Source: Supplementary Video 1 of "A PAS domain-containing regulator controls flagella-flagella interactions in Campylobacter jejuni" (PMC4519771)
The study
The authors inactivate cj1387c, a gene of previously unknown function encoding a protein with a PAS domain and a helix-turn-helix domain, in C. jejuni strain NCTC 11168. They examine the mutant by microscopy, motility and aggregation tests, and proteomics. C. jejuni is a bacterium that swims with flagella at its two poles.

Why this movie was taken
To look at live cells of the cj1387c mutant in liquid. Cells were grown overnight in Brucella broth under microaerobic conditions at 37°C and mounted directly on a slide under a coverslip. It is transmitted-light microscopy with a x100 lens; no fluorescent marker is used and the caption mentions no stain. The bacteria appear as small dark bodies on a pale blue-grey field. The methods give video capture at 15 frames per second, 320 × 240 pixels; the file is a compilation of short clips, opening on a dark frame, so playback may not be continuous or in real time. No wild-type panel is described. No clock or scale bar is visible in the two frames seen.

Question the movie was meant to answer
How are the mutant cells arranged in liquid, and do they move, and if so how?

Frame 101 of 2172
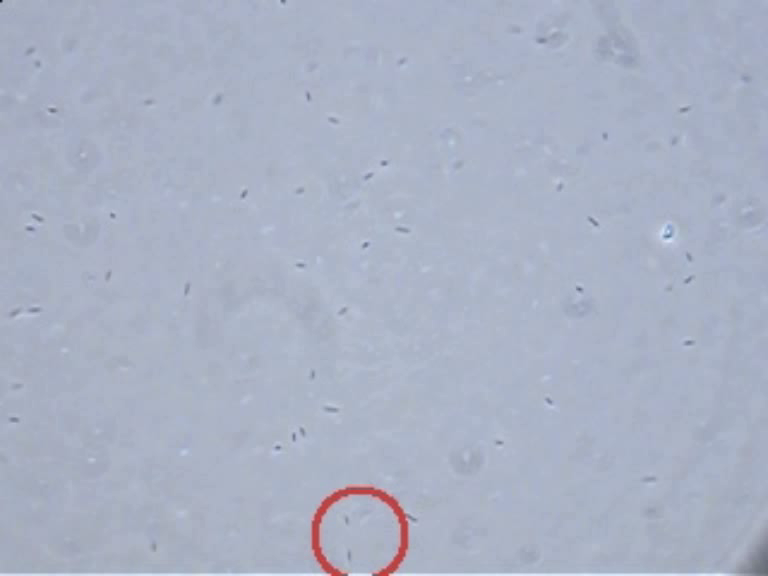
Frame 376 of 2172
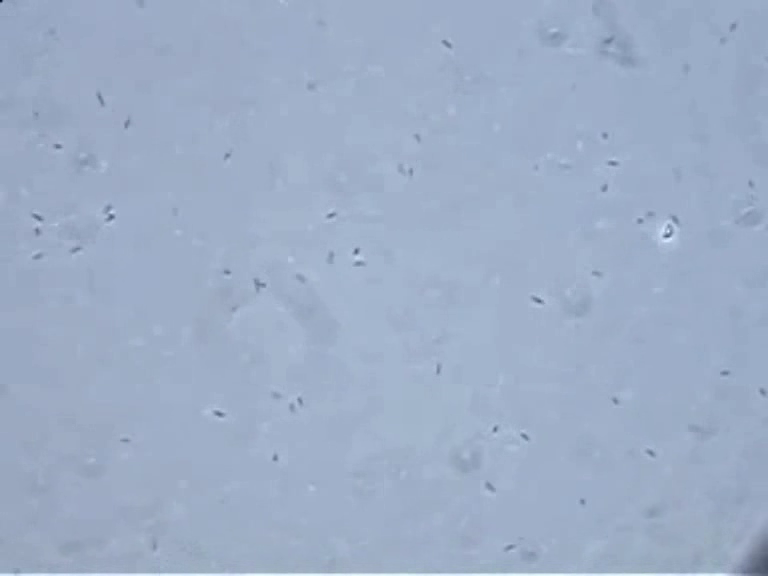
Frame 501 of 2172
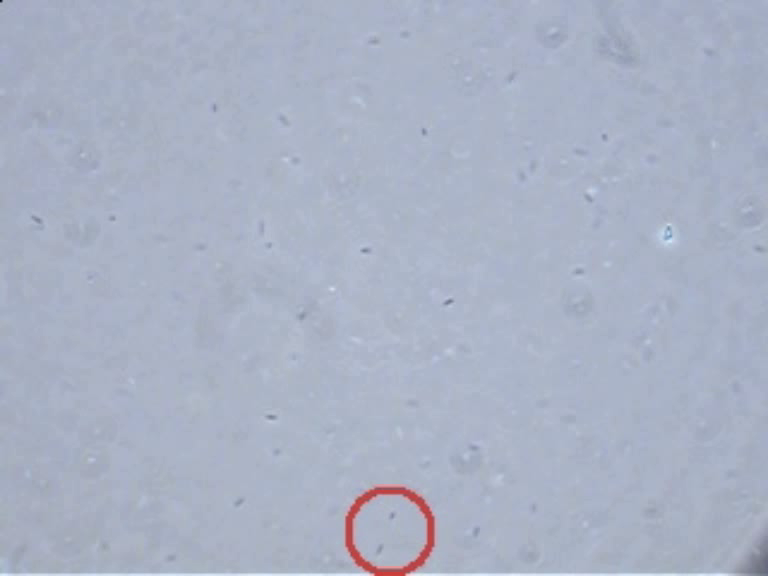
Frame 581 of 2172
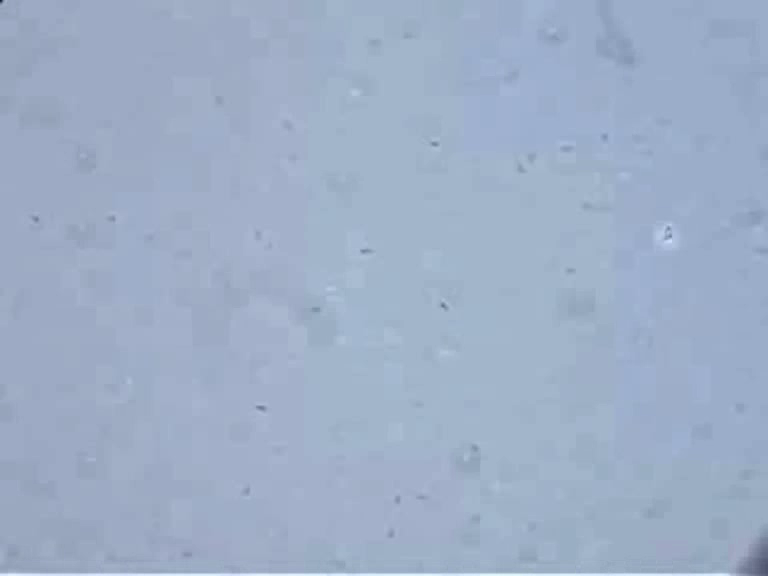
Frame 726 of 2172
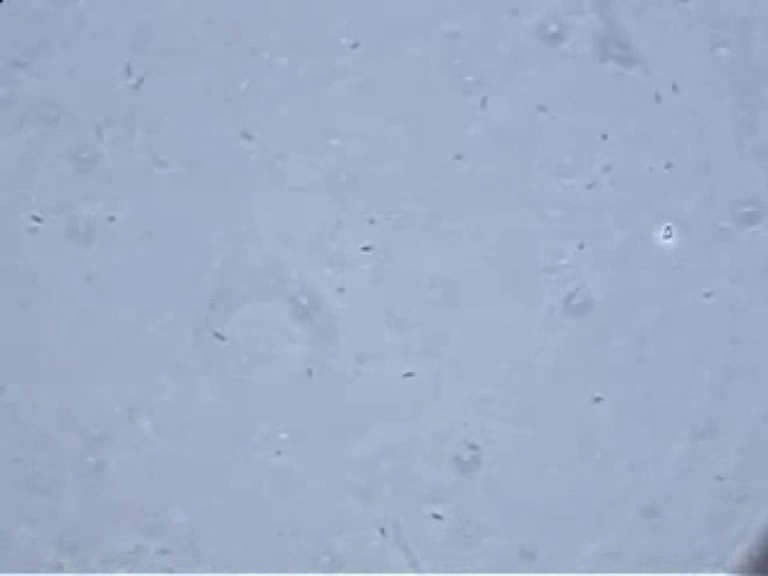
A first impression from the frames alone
Linked cells fall into two kinds: gapped groups and a contiguous constricted chain. Seen: centre-to-centre spacing in linked pairs ranges from about 1.5 to 3 cell lengths, and the three-rod row has regular gaps. The long form at 1745-1853 instead looks continuous, with three segments separated by constrictions. Inference: incomplete division explains the contiguous chain well, but does not naturally give different fixed gaps in other groups. Two linking mechanisms may coexist in this mutant, or one flagellar linkage may take various lengths. The notes mostly treated the pairs and chains as unseparated daughters, and the gaps weaken that reading.

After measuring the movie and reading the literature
Linked bacteria: clear gaps, plus one close joint
In this mutant most linked bacteria swim with a visible gap between them, as expected if their flagella hold them together, and the single "continuous" three-part chain has one open gap and one close joint, the latter perhaps a cell finishing division.

What cannot be tested comes first. The movie has no membrane, wall or flagellar stain and no wild-type control, so it shows spacing between bodies but not what joins them.

The bacteria lack cj1387c, and the paper's main claim is that such cells become linked by their flagella. The first reader saw clear spaces in most linked groups, but one form at 1745-1853 that looked like a single body with constrictions, and suggested two linking mechanisms.

The spaces are real in 6 of 6 gapped groups measured. Centres lie 18-36 decoded pixels apart, 1.9-3.8 body lengths. A gap was resolved in 44 of 44 joint-frames, with light near background in 43. One pair kept a spacing of 25.6-28.2 pixels while turning through 179 degrees. Spacing differs between groups.

The long form is not continuous. It is a single case. One joint drops almost to background (median dip 0.10), so it is an open gap; the other stays at 0.42. The second was shallower in 24 of 24 frames and in at least 22 of 24 under other ways of measuring. A frozen frame gives -0.04 against 0.45. Evidence against a sharp distinction must be stated too: the two ranges overlap between frames, one frame is nearly a tie (0.35 and 0.36), joint spacings form no two classes, and the last clip has an intermediate joint (0.28). Summed profiles of isolated cells show that 0.42 fits a constriction or an open gap of about 3 pixels, little more than one camera pixel.

The paper explains the gaps. Its stain shows filaments bridging cells at varied distances, and chains vanish without flagella. Unequal gaps therefore need no second mechanism. The close joint may be ordinary late division: the mutant's own Fig. 2D has a long bent member in a chain, Supplementary Figure 3 shows constricted doublets in trains of the paralysed double mutant, and Supplementary Figure 2 shows V-shaped doublets with no flagella. I put this at about 60%, with a short flagellar link at about 35%.

The text does not discuss dividing members. The nearest paper is the source itself; unseparated chains are known from an amiA mutant, which is aflagellate and non-motile. What remains is one train in which an open and a close joint swim together. A membrane stain on live trains would show whether the close joint is a septum.

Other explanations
A single flagellar linkage of variable length, joint B being the shortest. For: continuous run of spacings; B's dip fits a 3 px gap; clip 8 has an intermediate joint. Against: stained pictures show real contact doublets. About 35%; pixels cannot exclude it.
Blur or compression making separate cells look continuous. For: native pixel is 2.4 px and cell width 5 px; joint A looked continuous to the reader but is open. Against as the whole account: B is shallower than A in 24/24 frames and in the frozen frame. Explains A well; for the A/B difference about 5%.
A division-defect mutant forming unseparated chains. For: one narrow joint. Against: 7 of 7 joints in the gapped groups are open; contact doublets appear in other strains; growth is reported as wild-type (data not shown there). Under 5%.
Chance companions. Against: spacing held over long paths and turns. A null from unlinked cells was not obtained because automatic tracking failed, and the authors chose the groups. Small by inference; weakest for pair 3 (3 frames).

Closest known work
PMC4519771 (source; opened) is the nearest: same strain and movie, flagellar linkage reported and stained. Left over: gap lengths, and one train with an open and a close joint.
PMC7332011 (opened): cites linear chains of up to four cells in mutants with increased autoagglutination and notes they do not reverse; no gap or contact measurement in the passages read.
PMC6767375 (opened): C. jejuni amiA mutant forms unseparated chains with full septa; contact chains too, but aflagellate and non-motile.
PMC6742949 (opened): Cj1388 (RidA) in flagellar function; cites the source; no trains in the passages read.
PMC12445086 (opened): filament length alters autoagglutination; no trains in the passages read.
PMC3228812 (search result only): flagellar genes influence the site of division; not opened.

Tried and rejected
Automatic pair tracking lost or swapped most pairs, so positions were seeded by hand from checks and no chance-pair null was obtained. Sorting joints into two classes by spacing failed: no clear break in 9 joints. Reading the chain without following its turn seemed to swap the joints; smooth rotation fixed the labels and both halves agree separately. The p value in a check is set aside because the frames show one chain. Clip 8 folds and crosses other cells and was not tracked; its still shows an intermediate joint. Clips 1 and 2 may show similar or the same cells, so their agreement near 36 px is not counted as a repeat.

